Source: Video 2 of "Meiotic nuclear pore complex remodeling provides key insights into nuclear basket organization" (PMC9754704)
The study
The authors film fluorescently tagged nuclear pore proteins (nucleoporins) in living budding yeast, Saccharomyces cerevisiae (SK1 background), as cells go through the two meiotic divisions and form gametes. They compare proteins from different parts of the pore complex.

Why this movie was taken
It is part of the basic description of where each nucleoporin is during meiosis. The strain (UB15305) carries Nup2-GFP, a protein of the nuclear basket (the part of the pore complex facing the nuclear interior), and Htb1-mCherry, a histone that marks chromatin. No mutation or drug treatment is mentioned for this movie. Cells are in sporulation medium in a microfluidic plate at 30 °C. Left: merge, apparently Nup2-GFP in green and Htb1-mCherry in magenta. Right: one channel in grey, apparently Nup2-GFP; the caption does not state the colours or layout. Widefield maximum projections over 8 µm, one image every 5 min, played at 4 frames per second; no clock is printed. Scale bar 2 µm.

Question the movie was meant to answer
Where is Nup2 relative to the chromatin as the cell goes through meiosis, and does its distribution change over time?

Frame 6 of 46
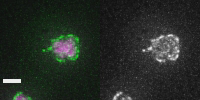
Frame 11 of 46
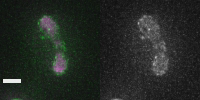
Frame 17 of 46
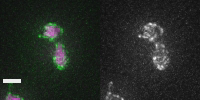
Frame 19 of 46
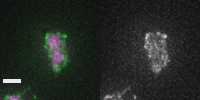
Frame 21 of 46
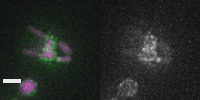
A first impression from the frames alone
Long Nup2-bearing envelope tubes precede anaphase I in both cells. The main nucleus extends a thin, bent or branched Nup2-positive tube without visible Htb1 in frames 7-8. It then elongates in frame 10. The neighbouring nucleus extends similar long thin projections in frames 17 and 19 and becomes a rod by frame 20. The neighbour divides about 50 min later than the main cell, yet its tube also comes just before elongation. The notes describe only the main cell's tube. A repeat at the same stage suggests that tubulation is tied to entry into division rather than being a random prophase pull. Possible causes are persistent actin or microtubule pulling, loss of telomere attachment leaving empty tethers, or excess membrane made before anaphase. Only two cells are seen, one of them cropped, and smaller projections occur from frame 4.

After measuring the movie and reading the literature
Yeast nuclei grow thin tubes before meiosis I
In the half hour before the first meiotic division, all four yeast nuclei that could be measured in four movies threw out thin projections of nuclear envelope that carry pore proteins but no detectable bulk chromatin; actin-drawn tubes are already known from earlier in meiosis, so what may be new is the late timing, and the cause is untested here.

A nucleus about to divide would be expected to be a smooth ball; here it is not. What could not be tested comes first: no movie covers a long uncropped prophase, and there is no actin, telomere or microtubule marker, so both the stage link and the cause stay open.

In the Nup2-GFP movie the nucleus is smooth at -45 to -35 min, then has a projection in 7 of 7 frames from -30 min to anaphase I at frame 10. Four of these are long (1.7-2.1 µm straight), bent or branched, with about half the rim's GFP and no detectable bulk histone (0.5-2.2 background SD against about 20 in the body). They change place around the rim. The cropped neighbour, dividing 50 min later, shows no upward tube in 12 measurable earlier frames, then a 1.6 µm projection at frame 17; frames 18-19 are by eye only, the measured gap being no larger than baseline. The observation is confirmed, with the neighbour the weaker case.

It repeats in 3 of 5 opened movies: Pom34, Nup60 and Nup1; two dim Mlp1 movies cannot be scored. Pom34 is a transmembrane protein, so the structures are envelope. Across four cells, tubes were detected in 15 of 22 frames from -30 to -5 min (9 reach 1 µm) and 0 of 7 at or before -35 min. Seven late frames have none, and short spurs also appear after anaphase I, so the link is not exclusive.

The paper prints this tube without comment in Fig S1B. In Fig 3A a Nup60 tube is absent 10 min before spindle-pole separation, present at separation and +15 min, and gone by +25, with both poles away from its tip (one cell). The text mentions only deformed nuclei in cdc20-mn arrest. Figures listed as unopened may hold more.

The kind is known: Nozaki et al., citing Koszul 2008, describe long actin-mediated nuclear protrusions, with or without a chromosome, as membrane tubes. What is left is the late timing. Actin is the best guess for the force, by inference.

The reader's claim that tubes are tied to division entry is partly supported. A Cdc5 role is only a lead: projections in cdc20-mn and in ndt80Δ with CDC5, smoother nuclei in cdc5-mn cdc20-mn, but one cell each, and the CDC5 cell already has a small spike at 0 min. I score a new case of a known kind, worth rescoring existing movies.

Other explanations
1. Ordinary prophase actin pulls with no stage link (~35%). For: same shape documented; movies start only 20-45 min before AI; small spike in a prophase-arrested ndt80Δ cell at 0 min; spurs after AI. Against: 0/7 early frames, no upward tube in 12 measurable earlier neighbour frames, absent at -10 min in Fig 3A.
2. Astral microtubules from a spindle pole (~10%). For: timing matches spindle assembly. Against: SPBs away from the tip in Fig 3A (one cell); three projections in main frame 7. No microtubule marker.
3. Excess membrane made ahead of anaphase (~25% as contributor, not exclusive with actin). For: authors note highly deformed cdc20-mn nuclei; projected body area in the main cell rises from 7.3-7.6 to 8.0-8.8 µm² once projections appear, though convex-hull masks and tube bases inflate this. Against: V1, V3 and V5 show no consistent rise through the same window; surplus alone does not explain thin straight tubes.
4. Lost telomere attachment leaving empty tethers: fits the absent Htb1 signal; untested, no telomere or Mps3 marker.
5. Artefact (<5%): projection overlap, motion between planes, aggregates. Against: seen in single z-slices (Fig S1B), with four tags, connected to the rim.

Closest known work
Nearest opened: PMC8656277 (by passages; Nozaki 2021). Same: budding yeast meiosis, actin/Myo2 pulls through LINC deform the nucleus; it cites Koszul 2008 for 'long actin-mediated nuclear protrusions with (or without) an associated orphan chromosome' forming a 'membrane tube'. Differs: late zygotene/pachytene. What is left as new: only that such tubes are seen in the last ~30 min before anaphase I, with pore proteins in them, in 4 of 4 measured cells. Koszul 2008 itself was not found, so is known only through this citation and may already cover later stages.
PMC2533701 (opened by passages; Wanat 2008): envelope deformations signal actin motion, need Csm4 but not Ndj1; no metaphase I tubes in passages read.
PMC13716544 (opened by passages): Myo2 degradation arrests after pachytene exit with Cdc5 expressed, so Myo2 has a late role; no tubes in passages returned.
PMC6711709 (opened by passages; King 2019): meiosis II nuclear remodelling; no pre-anaphase I tubes in passages returned.
PMC7529410, PMC7781623, PMC7536833, PMC12090705: titles/openings only.

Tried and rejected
A first detector with a global noise threshold found no nuclear bodies outside the main movie, so its zeros were discarded. A second missed the obvious V3 frame 7 tube because cytoplasmic haze inflated the mask, and picked up chromatin-positive false hits in V1 frames 10-11; discarded for the other movies. The third recovered the V3 tube and the clear tubes in main, V1 and V5, but missed a basal bulge in V1 frame 5 and a small spike in V3 frame 5 that are visible by eye, and does not separate the neighbour's faint tube in frames 18-19. V4 was excluded from counts: frames 2-3 hits carry Htb1 at 8-10 SD because the nucleus was under-segmented. V9 was judged by eye only. Neighbour frame 22 'topmost' value is contaminated by the main cell and was ignored. The idea that the tube marks a spindle pole was disfavoured on Fig 3A. V6-V8 and V10 were not opened (limit of five).

